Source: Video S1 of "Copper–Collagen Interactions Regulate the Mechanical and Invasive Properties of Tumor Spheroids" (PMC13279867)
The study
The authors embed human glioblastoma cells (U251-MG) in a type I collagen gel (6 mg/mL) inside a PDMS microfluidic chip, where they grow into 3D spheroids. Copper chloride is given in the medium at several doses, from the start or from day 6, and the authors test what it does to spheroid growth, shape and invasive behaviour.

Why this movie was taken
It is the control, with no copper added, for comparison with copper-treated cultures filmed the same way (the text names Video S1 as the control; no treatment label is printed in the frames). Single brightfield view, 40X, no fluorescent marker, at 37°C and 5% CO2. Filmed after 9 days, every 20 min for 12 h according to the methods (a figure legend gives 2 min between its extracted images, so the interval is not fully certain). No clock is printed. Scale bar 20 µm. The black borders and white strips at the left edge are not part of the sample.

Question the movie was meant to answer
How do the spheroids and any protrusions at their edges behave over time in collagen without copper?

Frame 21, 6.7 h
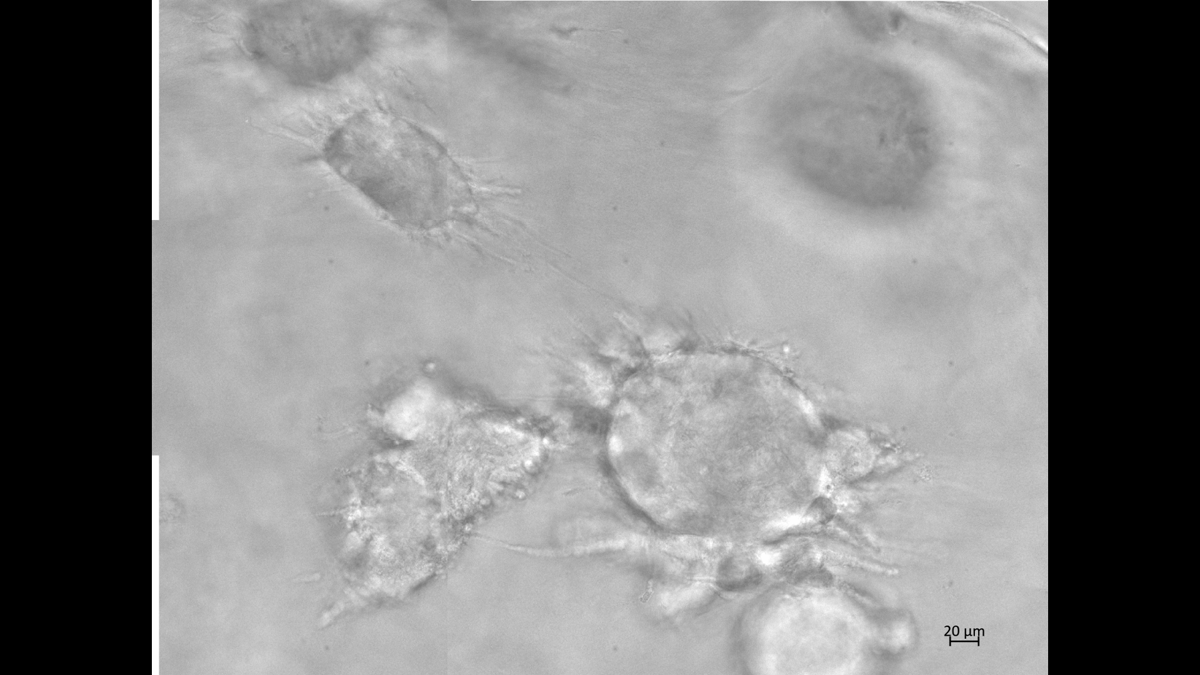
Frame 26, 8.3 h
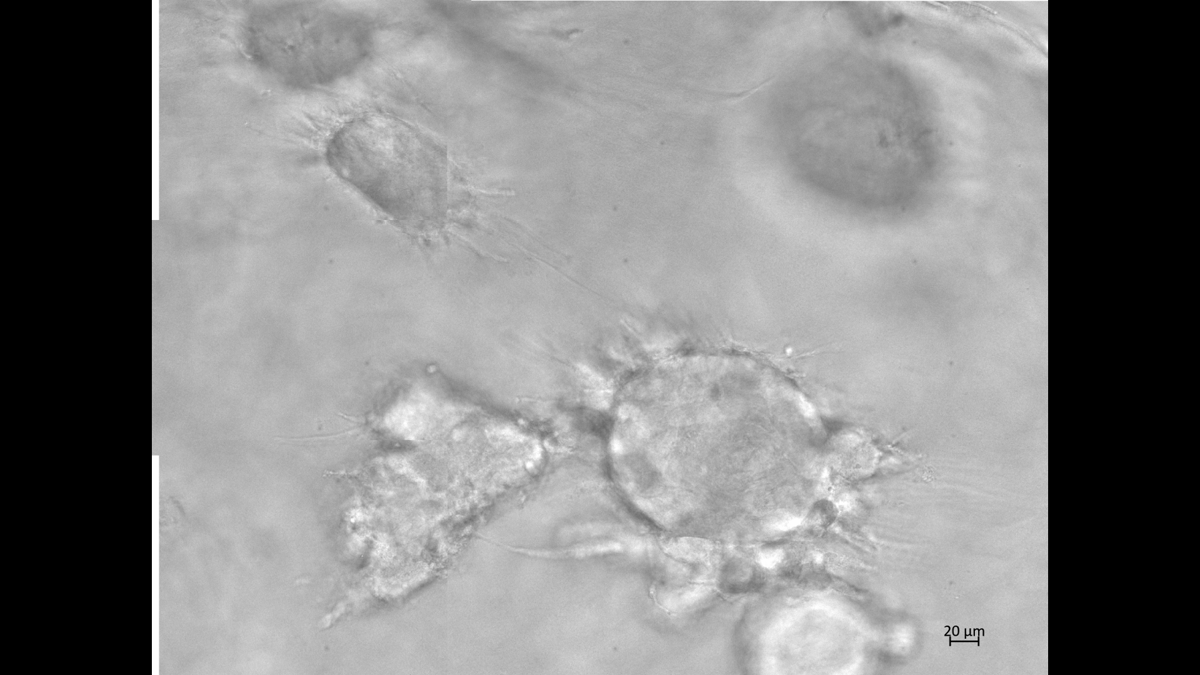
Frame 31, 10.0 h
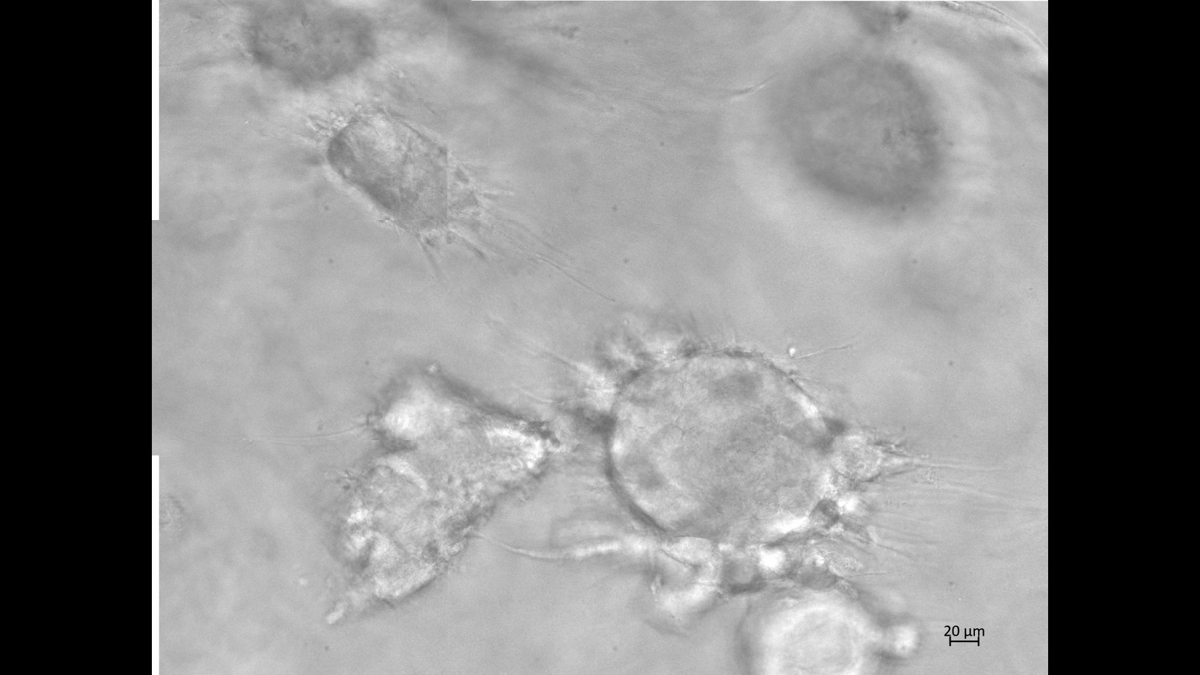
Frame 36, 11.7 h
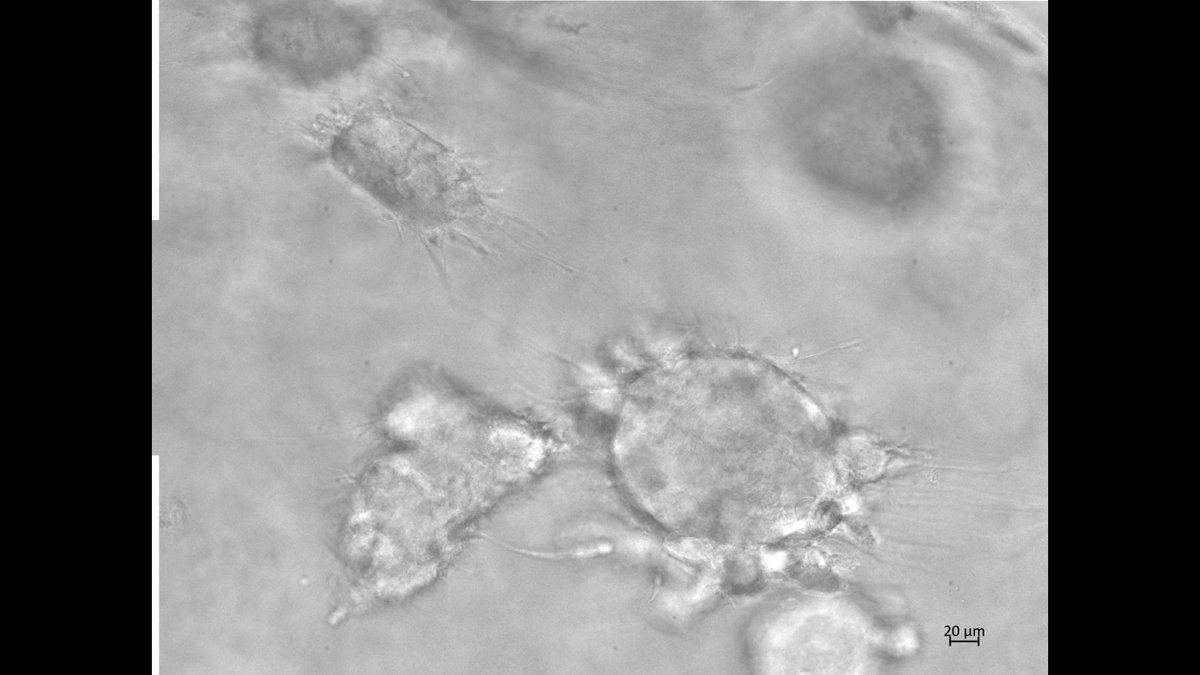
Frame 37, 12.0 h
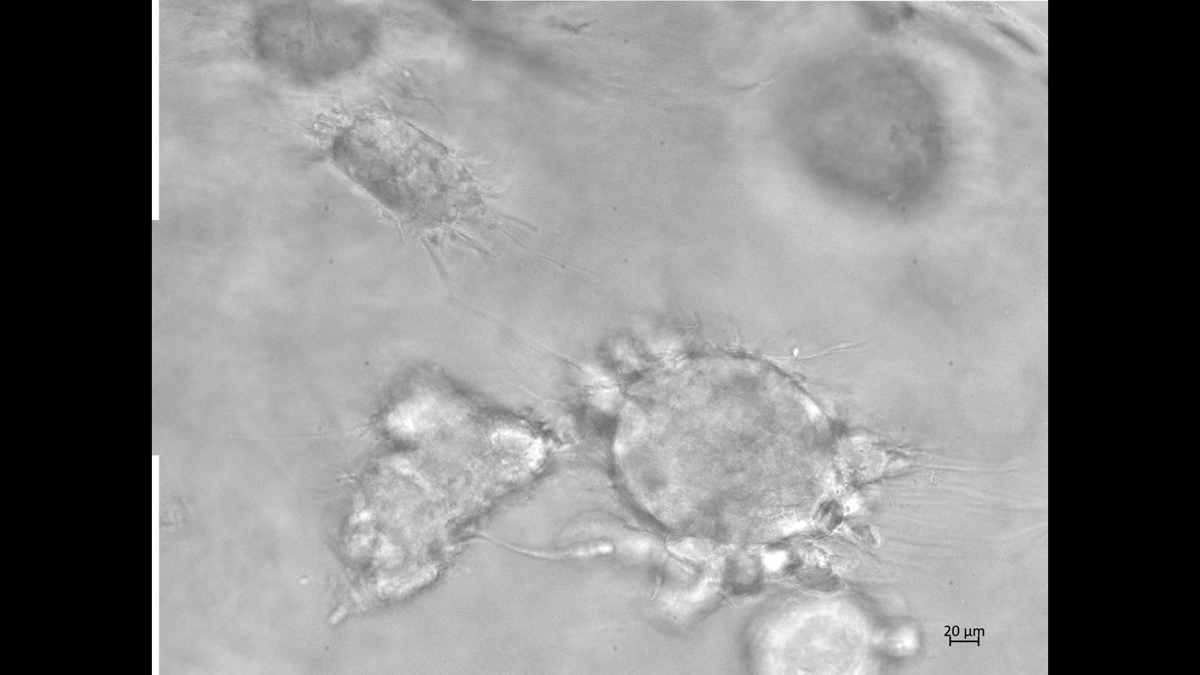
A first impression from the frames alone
Straight parallel lines develop in the gel ahead of one flank while the large old process there withdraws. Seen: from about 6 h fine, straight, nearly parallel lines become traceable in the gel beyond the lobe, and they lengthen and sharpen to 12 h. Over the same hours the thick, tapering lower process on this flank collapses to a stump. The flank therefore seems to trade a few thick, wandering processes for many thin, straight ones, or for aligned collagen. Established: cell traction can align collagen into tracks that guide invasion. Inference: this could be a track-laying phase before invasion, arising without copper and on one side only. A shift of focus onto lines already present is the main alternative.

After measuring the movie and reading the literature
Fine straight lines appear as thick processes withdraw
On one side of one untreated brain-tumour cell ball in collagen gel, a set of fine straight lines comes into view over about six hours while two thick cell processes on that side pull back, but brightfield images cannot show whether the lines are thin cell extensions, pulled collagen fibres, or partly a change of focus.

What decides the nature of these lines, a z-stack with a cell and a collagen channel, does not exist for this movie. What follows is one flank of one spheroid in the only control movie.

Early in filming that flank bears two thick processes and several short spikes. Both thick processes withdraw, the longest from about 72 µm at frames 6-8 to 2 µm at the end, about 8 µm/h at 20 min per frame. From about frame 15-17, fine nearly parallel lines strengthen in the gel beside them: coherence climbs from about 0.1 to 0.6 while distant cell-free gel stays near zero. The first reader's observation stands.

The proposed trade is weaker. Withdrawal begins before the lines, which mostly occupy different gel, and the patch beside the long process's former tip never becomes aligned. Pooled contrast rises from the base outward between x=955 and 985, but only 6 of 11 traced ridges show that order on their own.

Focus is a serious rival. Faint streaks precede the lines. Debris among them, measured so that the lines contribute little, loses sharpness and partly recovers, so the plane did move. Yet at equal debris sharpness, line contrast is about 0.77 at frames 7-10 and about 1.8-2.3 after frame 25. Refocusing alone is therefore less likely, though a tilted line or opposite sides of focus could still mimic the change.

Thin cell processes are the likeliest material. The paper's phalloidin images of controls are full of long, straight, often parallel processes, and the upper line pair here joins the lobe's tip. Aligned collagen would also be straight and stable, but traction should draw the gel in, and the one debris marker stays within about 1 µm of its place relative to the spheroid for 12 h. No cell was seen following the lines, so track-laying before invasion is speculation.

Repetition is poor: 1 of 4 other movies (S3, a copper condition according to the text) shows short streaks, lost when focus jumps; S2 and S4 show none, and S5 an ordinary branched protrusion.

The paper prints this flank, rotated, as the control row of Figure 3b. Its last panel, resembling frames 28-31, contains the lines unmarked, and its 2-min spacing looks inconsistent with 20-min frames. The text passages read do not mention the lines. Extending and retracting protrusions on spheroids (PMC10605924) and radial collagen alignment are known; only the timing on this one flank is left, and it is at most a new case of known behaviour.

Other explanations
(1) Slow focus or tilt change revealing lines already present, about 25%. For: faint streaks precede the lines and sharpen; 5 of 11 ridges have no outward order; the debris cluster among the lines, measured along x so that the lines contribute little, loses sharpness (2.3-2.8 at f2-6 to 1.65-1.9 at f11-16) and only partly recovers (1.9-2.4 at f24-37), so the plane did move; an out-of-focus sphere changes contrast (24 at f2, 43 at f17, 45 at f35); S3 streaks vanish when focus jumps. Against: at equal debris sharpness (2.0-2.35) contrast is 0.76-0.78 at f7-10 but about 1.8-2.3 at f25-37 (the plane could be on opposite sides); cell-free gel stays flat; the sphere changes mainly before f17, the lines after. A tilted line under slow drift could mimic growth.
(2) Collagen drawn into aligned strands by traction, about 20%. For: straight, parallel, laterally stable, radial lines; alignment around spheroids is established. Against: the one gel marker among the lines stays within 1 px (<1 µm) of its place relative to the spheroid for 12 h; no collagen channel; the paper reports no major change in collagen organisation, with preferential orientation only in 'specific treatments'. 'Track-laying before invasion' has no support: no cell was seen entering the line field by 12 h.
(3) Compression or tile artefact, about 5%: the lines curve, persist and move with the sample.

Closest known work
Nearest: PMC10605924 (passages opened): cancer spheroids in collagen send out 30-100 µm thin protrusions that extend and retract at 21-25 µm/h and pull collagen inward. Same: thin dynamic processes on a spheroid. Differs: basement-membrane-coated breast and oral cancer spheroids, and inward collagen movement, not seen here at one marker. Left as new: only the timing in one flank, thick processes going as fine straight lines come.
PMC4773852 (passages opened): tumour spheroids align collagen radially up to five radii; Rho kinase-myosin dependent; imaged at 48 h in reflection.
PMC4896628 (passages opened): CT26 spheroids; radial collagen bundles appear over 24 h under proven tension.
Abstracts only: PMC5206731, PMC4791242, PMC9103681 (collagen remodelling, pre-invasive contraction, glioblastoma microtubes).

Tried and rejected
Lines as the wake of the long process: different gel, and no alignment by its former tip. Whole-field sharpening: cell-free patches stay flat. Uniform outward growth of every line: only 6 of 11 ridges. My first focus control (debris sharpness 5.4 at f5, 4.8 at f35) was partly contaminated by the lines; the line-insensitive version shows a real loss and partial recovery of focus, so focus was kept as a serious rival. Effect restricted to no copper: short streaks also in S3. Strict one-sidedness: other radial features appear. The tile scan in a check printed no numbers and was rerun lighter; its highest gains in this movie lie at the ordinary NE spike, so the index cannot tell collagen from processes. The gain-1.5 view saturated and was not used.

